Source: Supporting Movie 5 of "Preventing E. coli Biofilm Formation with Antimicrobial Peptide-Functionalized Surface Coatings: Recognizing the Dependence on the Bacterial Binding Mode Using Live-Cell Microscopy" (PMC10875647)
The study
The authors use label-free microscopy in a microfluidic channel to follow single E. coli on glass carrying a covalently attached small antimicrobial peptide (AMC-25-04), and compare this with mannose-coated glass and with peptide in solution.

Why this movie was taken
To record the small motions of a surface-bound bacterium early in the experiment (30 min time point). The cell is E. coli K12 MG1655 ΔfimA, which lacks type-1 fimbriae, on the peptide-coated channel floor, at 37 °C under flowing LB medium (about 30 µm/s at 1 µm above the surface). Brightfield, 63x water-immersion objective, no fluorescent marker; grey levels are only optical contrast. Single panel, apparently a crop around one cell. Acquired at 2 frames per second and played at 25 times real speed; if no frames were skipped, 121 frames cover about 1 min. No scale bar or clock; flow direction in the frame is not stated.

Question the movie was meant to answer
How, if at all, does the attached bacterium move about its long axis, and which parts of the cell move more or less?

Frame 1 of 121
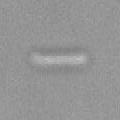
A single E. coli rod lies on glass carrying a covalently attached antimicrobial peptide, while LB medium flows past at 37 °C. Its envelope consists of an inner membrane, a thin peptidoglycan wall that holds the rod shape, and an outer membrane coated with negatively charged lipopolysaccharide. Antimicrobial peptides of this kind are usually cationic and amphipathic, so attraction to lipopolysaccharide probably holds the cell down. Because ΔfimA removes type-1 fimbriae, those long, flexible tethers are absent and the envelope can sit close to the peptide. Flagella or other surface polymers could still contribute, but brightfield cannot resolve them.

Flow drag and thermal collisions constantly push on such a cell, and any working flagella would add to this. The bonds resist, so the parts that move most should be the least firmly held. A pivot at one pole, rocking about the middle and uniform jitter would each imply a different distribution of contacts.

At this moment the bacterium lies essentially flat, since refractive contrast outlines nearly its whole length as a straight, intact rod with no clear division constriction. One pole looks fainter and more diffuse than the other; it may be slightly lifted or caught moving during the exposure. A single frame shows neither motion nor whether the cell is viable.

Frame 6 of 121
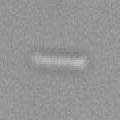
The bacterium is held in place but still swivels: within 2.5 s its brighter pole dips a few degrees to one side, crosses to the other side, then dips again by about 4°, all in the plane of the glass. The sideways movement grows steadily along the body. The half near the fainter pole hardly moves, the midcell shifts about half as far as the brighter pole, and the brighter pole goes furthest. This favours a pivot near the fainter pole over rocking about midcell, sliding of the whole cell or uniform jitter.

The cell neither drifts along the glass nor keeps turning, so its bonds near that end probably act as short, compliant tethers that limit the swing. Steady flow alone should hold the rod at one angle; reversals between frames suggest thermal kicks, perhaps with flagellar forces or flow fluctuations. The fainter pole stays diffuse even though it moves least, so motion blur is an unlikely cause; a slight difference in height or focus is more plausible.

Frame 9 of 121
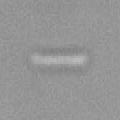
The bacterium swings back to the orientation it held before, as expected if its attachments act like a weak spring. It stays strongly tilted for another half second, then returns to level over about 1 s in two steps. The brighter pole makes the whole journey and the midcell about half of it, while the end near the fainter pole stays put. This strengthens the case for turning about contacts near the fainter pole.

A free rod a few micrometres long would typically wander by ten degrees or more in half a second through rotational diffusion, even with extra drag near the glass. This cell stays within about 5°, so contacts probably limit its rotation. Peptide linkers or local give in the outer membrane could supply the restoring pull. So could flow, because drag on a rod held near one end tends to swing it into line like a weathervane. Bonds breaking and re-forming are also possible, but the return to one orientation gives no sign of lasting detachment or of new adhesion locking the cell down.

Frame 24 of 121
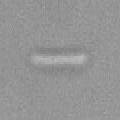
The bacterium goes quiet for about 5 s, then swings to both sides of its resting orientation, which fits an elastic hold around a middle position better than switching between level and one tilted state. For most of this interval its axis stays within about 1° of level. The brighter pole then swings slightly to one side, dips to the other side by 2–3° and returns past level, all within about 1.5–2 s.

A quiet spell this long could mean that an extra bond briefly damped the cell. Irregular thermal collisions against compliant bonds can also give uneven activity, and weak flagellar forces could look similar. Steady flow would add a constant bias, not reversals.

The brighter pole shows the largest excursions, the midcell smaller ones in the same direction, and the region near the fainter pole almost none. Poor contrast blurs only the fainter tip itself; just inside it the body is as clear as at midcell and still barely moves. The anchoring contacts therefore probably lie toward that end. The rod keeps its position, length and straight outline, with no sign of detachment or lysis.

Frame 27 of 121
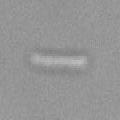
The bacterium swings like a lever hinged near one end: its brighter pole stays on one side for about a second, then crosses to the other by about 4° within a single 0.5 s interval. The midcell travels the same way by a little under half as much. The fainter pole gives only a slight counter-shift, roughly a tenth of the brighter pole's movement, as expected if it projects just a little beyond the pivot. Most of the body is therefore loose, while the contacts near the fainter end hold.

The speed of the reversal fits an elastic hold. A rod confined to a few degrees by springy bonds should, by rough estimate, relax in tens of milliseconds to a tenth of a second or so, depending on its length and its distance from the glass, so thermal kicks could reverse it between frames. The apparent pause may then be chance sampling, although a briefly formed extra bond along the loose part could also bias it. Flagellar forces remain possible. The swing stays limited and the rod does not travel, so the anchoring persists.

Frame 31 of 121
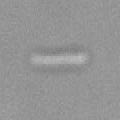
The bacterium rocks across its resting orientation again, this time pausing near the middle instead of flipping straight over. The brighter pole leaves its dipped position within 0.5 s, the rod stays close to level for about a second, and the same pole then swings about 2° to the opposite side. The fainter pole gives a smaller counter-shift, and the midcell follows the brighter pole on its way back to level, so the pivot still lies between midcell and the fainter pole.

A slow crossing after the earlier fast one argues against a regular beat or two fixed tilted states. Thermal kicks on an elastic hold would give such uneven timing, with near-level orientations visited often because they strain the bonds least. Bond rearrangement or weak flagellar forces are not excluded. The unchanged position and outline give no sign of detachment, stiffer anchoring or lysis.

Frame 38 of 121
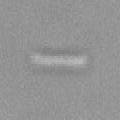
The bacterium favours one side of its resting orientation for about 3 s, then crosses over within one 0.5 s interval. Before the crossing its brighter pole makes two excursions toward the same side, one of about 2° and a smaller one, with near-level pauses between them. It then swings about 3.5° to the dipped side, carrying the midcell with it, while the fainter end moves only slightly the other way. The loose end has not become fixed, and the hinge near the fainter pole remains.

If thermal collisions drive these swings, the rotational hold is very soft: below about 1 pN per µm felt at the brighter pole, by rough estimate for a rod a few micrometres long. Even one typical molecular tether out there would probably be stiffer, so the load-bearing contacts probably cluster within a few hundred nanometres of the pivot, leaving the rest of the body free.

The one-sided spell may be chance, a short-lived bond that shifts the rest angle, or a weak steady force that comes and goes.

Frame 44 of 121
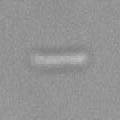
The bacterium rocks freely, crossing its resting orientation several times in 3 s. The brighter pole stays dipped for about half a second, returns just past level, dips again, then passes through level to the opposite side. The midcell goes the same way each time by about half as much, and the fainter pole counter-shifts weakly, so the cell keeps turning about contacts near the fainter end. Any bond that biased it to one side just before was short-lived, although irregular thermal rocking could produce one-sided and active spells without one.

The brighter tip now looks bent relative to the body. Compression is the likely cause, because the pressurised, peptidoglycan-walled rod is far too stiff for piconewton forces to bend it visibly; the whole cell is probably turning on its soft contacts.

About 21 s into the recording, swings of similar size show no obvious strengthening of adhesion. They do not reveal whether the peptide has harmed the cell, since a dead but intact rod would also jiggle thermally.

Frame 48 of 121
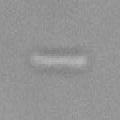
The bacterium keeps swinging about contacts near its fainter end. Its brighter pole stays on one side for about 1.5 s, swings further out midway and eases back, then crosses to the opposite side within 0.5 s. The midcell shifts the same way by a smaller amount and the fainter pole by almost nothing, so the cell is turning, not sliding.

A single point bond would leave the rod almost free to swivel, so the limited swing probably reflects several peptide–envelope contacts spread over a small patch, which twist and pull back together. Flow could help: with a pivot near one end, drag on the long free part gives a torque that pulls the rod into line with the stream. At the stated flow speed this would, by rough estimate, supply only a minor part of the restoring torque, and the flow direction in the frame is unknown. Thermal kicks still explain the uneven timing, though flagellar forces remain possible.

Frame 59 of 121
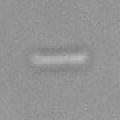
The bacterium rocks to both sides of its resting orientation again, with no sign that its hold is tightening. Over 5.5 s the brighter pole drifts from its dipped side to slightly past level within about 2 s, dips again about 1.5 s later to one of its larger tilts (about 3°), returns to level, then crosses to the other side. The midcell swings with it, by more than half as far in the largest dip, while the fainter end barely moves. A steady torque would keep the rod on one side, so fluctuating forces, probably thermal, fit better.

The limited angle also argues against tethering by a single working flagellum. In classic tethered-cell experiments the motor spins the body through full circles, and even at 2 frames per second that would scatter the orientations widely. Envelope contacts therefore probably carry the load, though a stalled motor or flagella rotating freely in the medium are not excluded.

The abrupt dark line across the rod is probably compression, not a division septum.

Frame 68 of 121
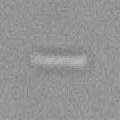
The bacterium spends much of this interval within 2° of its resting orientation, then makes the fastest swing so far. Its brighter pole levels within 1 s and makes small excursions for about 2 s. It then swings out to one side and crosses to the opposite side within 0.5 s, a turn of about 4.5°. The midcell follows in the same direction, and the fainter end moves only slightly the other way. So, 34 s into the recording, the brighter pole has not been pinned and the fainter end has not let go; fluctuating thermal forces on soft contacts still explain the motion best.

A rigid rod lying on glass could touch along its whole length, so one held end and one free end imply that strong bonds are patchy. Salt in LB screens charge attraction beyond about a nanometre, so perhaps only spots of very close contact bind. Fixed peptides cannot migrate to add bonds, which may slow any strengthening.

The dark line across the rod is gone within 1.5 s, which supports compression rather than a septum.

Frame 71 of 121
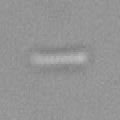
The bacterium holds one tilt for about 0.5 s, then swings across its resting orientation in two steps. The brighter pole leaves its dipped side and passes level within 0.5 s, then moves further out in the next, about 5° in all. The midcell moves the same way by more than a third as much, and the fainter end makes only a faint counter-shift. Neither end visibly advances along the long axis, so the contacts still resist sliding better than turning. This single crossing fits thermal rocking, but does not exclude weak flagellar forces.

Geometry helps explain how short bonds allow this. In a rod about 3 µm long hinged near one end, a 3° turn moves the far pole by over 120 nm, but stretches a bond 100 nm from the pivot by only about 5 nm. MG1655 makes lipopolysaccharide without the long O-antigen (PMC12505904), so its reach is only a few nanometres. Peptide linkers or local outer-membrane give probably supply some of the compliance.

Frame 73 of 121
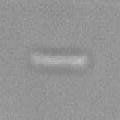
The bacterium swings back across its resting orientation within 1 s, returning its brighter pole to the dipped side it left about 2 s earlier. It is nearly level halfway through, then the brighter pole dips further and the midcell follows, while the fainter end shifts only a little the other way. This again fits turning on contacts near the fainter end, with the rest of the body loose.

Together with the previous swing, this looks like one smooth out-and-back cycle. If recoil takes only tens of milliseconds, successive frames should be almost independent and such an ordered sequence would be chance. If it recurs, recoil may be slower, either because a long rod hinged near one end sweeps a lot of fluid close to the glass, or because bonds near the pivot break and re-form and add friction. A slow active beat is possible but unsupported by the uneven timing so far, and faster flagellar vibration would be missed at 2 frames per second.

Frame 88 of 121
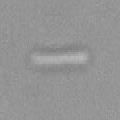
The bacterium first keeps to one side, then settles near level for about 4 s, and finally jumps across. Over the first 3 s its brighter pole moves back and forth between level and the dipped side, with the deepest dip, about 2.5°, some 2 s in. The axis then stays within about 1° of rest until, in the last 0.5 s, the brighter pole swings nearly 3° to the opposite side. The midcell goes with it and the fainter end hardly moves, so the hinge near that end persists about 44 s into the recording.

The crossing itself is as quick as earlier ones; the rod does not creep steadily from one side to the other. The quiet spell resembles the one early in the recording. A short-lived extra bond could damp the free part of the body and then release it, but thermal rocking on soft contacts also lingers near level by chance. Nothing here requires the rest angle to have shifted, and weak flagellar forces remain possible.

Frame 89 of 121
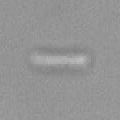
The bacterium swings quickly back through its resting orientation: within 0.5 s its brighter pole moves from the opposite side to slightly past level, a turn of over 3°. The midcell returns with it by nearly half as much, and the fainter end hardly moves. The sudden swing just before has therefore not locked the rod at a new angle. Elastic recoil of the contacts near the fainter end, or a thermal kick the other way, explains the return equally well.

The rod does not slide as it turns: both ends keep their place along the long axis to within about half a percent of the cell length. That fits a hinge whose bonds allow twisting but resist lengthwise movement, because sliding would strain every bond equally, including those at the pivot.

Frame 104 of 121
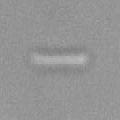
The bacterium keeps rocking over these 7.5 s, so its contacts remain soft about 52 s into the recording. Its brighter pole moves slightly to the raised side, sits on the dipped side by about 1.5° for some 2 s, and returns near level. It then dips further, to about 2.5°, and crosses to the raised side within 0.5 s before levelling. These uneven, few-degree reversals still fit thermal kicks better than tightening adhesion, though weak flagellar forces are not excluded. No new rest angle is kept.

The fainter end again moves least, and the midcell takes part in each swing by an intermediate amount. One rigid turn about a hinge near the fainter end accounts for most of the motion, and any sideways sway of the whole rod is small by comparison. A cell held by contacts along its whole length could not move this way, so most of the lower surface is probably not bonded to the peptide.

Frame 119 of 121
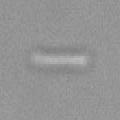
The bacterium is still swinging on soft contacts 59 s into the recording, so its hold has not visibly tightened over the minute. Its brighter pole goes to the raised side for about a second, returns just past level, then stays on the raised side for about 3 s with only small changes. It then crosses to the dipped side by about 4° in 0.5 s and eases back toward level. The midcell moves the same way by an intermediate amount, while the fainter end shifts little.

This is one of the longest one-sided spells, so the rest angle may have shifted for a few seconds, perhaps as bonds near the pivot rearranged; chance is also possible.

Movement has been least near the fainter end and has grown along the body to the brighter pole throughout, which fits contacts clustered toward the fainter end. Thermal kicks remain the simplest drive, although only a non-motile or killed control could exclude flagella. Surface-fixed peptide can act only where the envelope touches it, so a small, loosely held patch would probably limit early damage; the intact outline fits this but cannot show it.

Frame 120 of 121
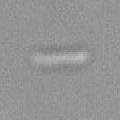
The bacterium makes another quick swing almost a minute into the recording: within 0.5 s its brighter pole goes from slightly dipped to clearly raised, turning the rod by about 4°. The hold is therefore still soft, and the easing back toward level just before did not mean it was settling.

The midcell swings up with the brighter pole, by more than half as far, and the fainter end hardly moves. This is the pattern seen throughout: a rod hinged at a contact patch toward its fainter pole. The slight counter-shifts of the fainter tip in earlier swings suggest that the patch lies a little inside that tip, not at its very end. Thermal kicks could drive the turning, while weak flagellar forces remain possible.

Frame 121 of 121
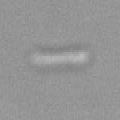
The bacterium holds its swing in the last 0.5 s: its brighter pole stays on the raised side at about 3°, with the midcell still raised and the fainter end still in place. The recoil that usually follows a large swing has not yet come when the recording ends. Pauses of this length have occurred before, so this one need not mean a new bond.

Over the minute, the rod has turned by only a few degrees either way about a point roughly a sixth of its length from the fainter pole. Movement is least there and grows steadily through the midcell to the brighter pole, with no lasting tightening and no clear travel. A small, compliant contact patch near the fainter end probably holds the cell. The motion itself does not show whether the peptide has harmed it.

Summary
The E. coli rod is probably held on the peptide-coated glass by a small patch of compliant contacts between its outer membrane and the fixed peptide, close to its fainter pole. Without type-1 fimbriae, it lacks those long tethers. Throughout the minute it swings about this patch irregularly by up to 3–5° either side of rest (standard deviation about 1.6°). After early swings of up to 4–5° at 2.5–3 s, it stays within about 1° of rest for some 5 s, then swings to both sides. A second quiet spell, at about 39.5–43 s, ends in a sudden swing, and the rod favours one side for about 3 s near 55–58 s. Crossings typically take 0.5–1 s, and the largest turn the rod by over 4° in 0.5 s.

Thermal kicks on soft bonds explain this most simply, since steady flow alone would not reverse the tilt; weak flagellar forces remain possible. The rod stays intact, and the spread of angles is the same in the first and last 20 s, so the hold neither tightens nor loosens visibly. Both ends shift together by 1–2% of the cell length over the minute, which may be stage drift. Viability cannot be judged from this motion.

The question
The movie answers this. The long axis rocks in the plane of the glass about a point roughly 10–20% of the cell length from the fainter pole, and the pivot stays there all minute. Movement is least near that end, about half as large at midcell and greatest at the brighter pole, so the cell is hinged near one end, not seesawing about its middle. The fainter tip shows at most a slight counter-swing. Frames 6–9, 26–27, 67–71 and 119–120 show this best; among the frames above, compare 120 and 121, with the brighter pole raised, with 6 and 7, where it is dipped.

Compression adds error to the exact pivot, but does not create this pattern: a rod turning about midcell would show equal and opposite swings of the two poles. Sideways sway of the whole rod is small. Rolling around the long axis would be invisible in such a symmetric, unmarked rod.

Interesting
1. One end is held and the rest is free. Contacts could cluster there by chance at landing, or flow could have swung the free part downstream of the first bond; the flow direction is not given. The least mobile end also looks more diffuse, perhaps from a difference in height. Confidence is high for the off-centre pivot, low for its cause. Reversing the flow, with interference reflection or TIRF imaging of a membrane dye, would map contacts and separate these.

2. Orientation is only weakly related to that half a second earlier (correlation about 0.3) and unrelated a second later, so forgetting is fast but perhaps slower than pure elastic recoil. Slow bond breaking and rebinding, or drag on a long lever near the glass, could add the delay. In the study's last companion movie, whose time point and strain are not labelled in the frames, a rod with similar total swing moves much more gradually from frame to frame. Confidence is moderate. Recording at hundreds of frames per second across salt concentrations or peptide densities would test it.

3. The cell lengthens by no more than about 1% in the minute, whereas doubling every 20 min would give about 3%. Growth may therefore be below its maximum, but one minute of compressed images of one cell is weak evidence. Fixed peptide touching only a small patch may limit envelope damage. Confidence is low. Following length, angular variance and a permeability dye from landing onward, beside motility-deficient and killed controls, would separate adhesion, flagellar drive and damage.

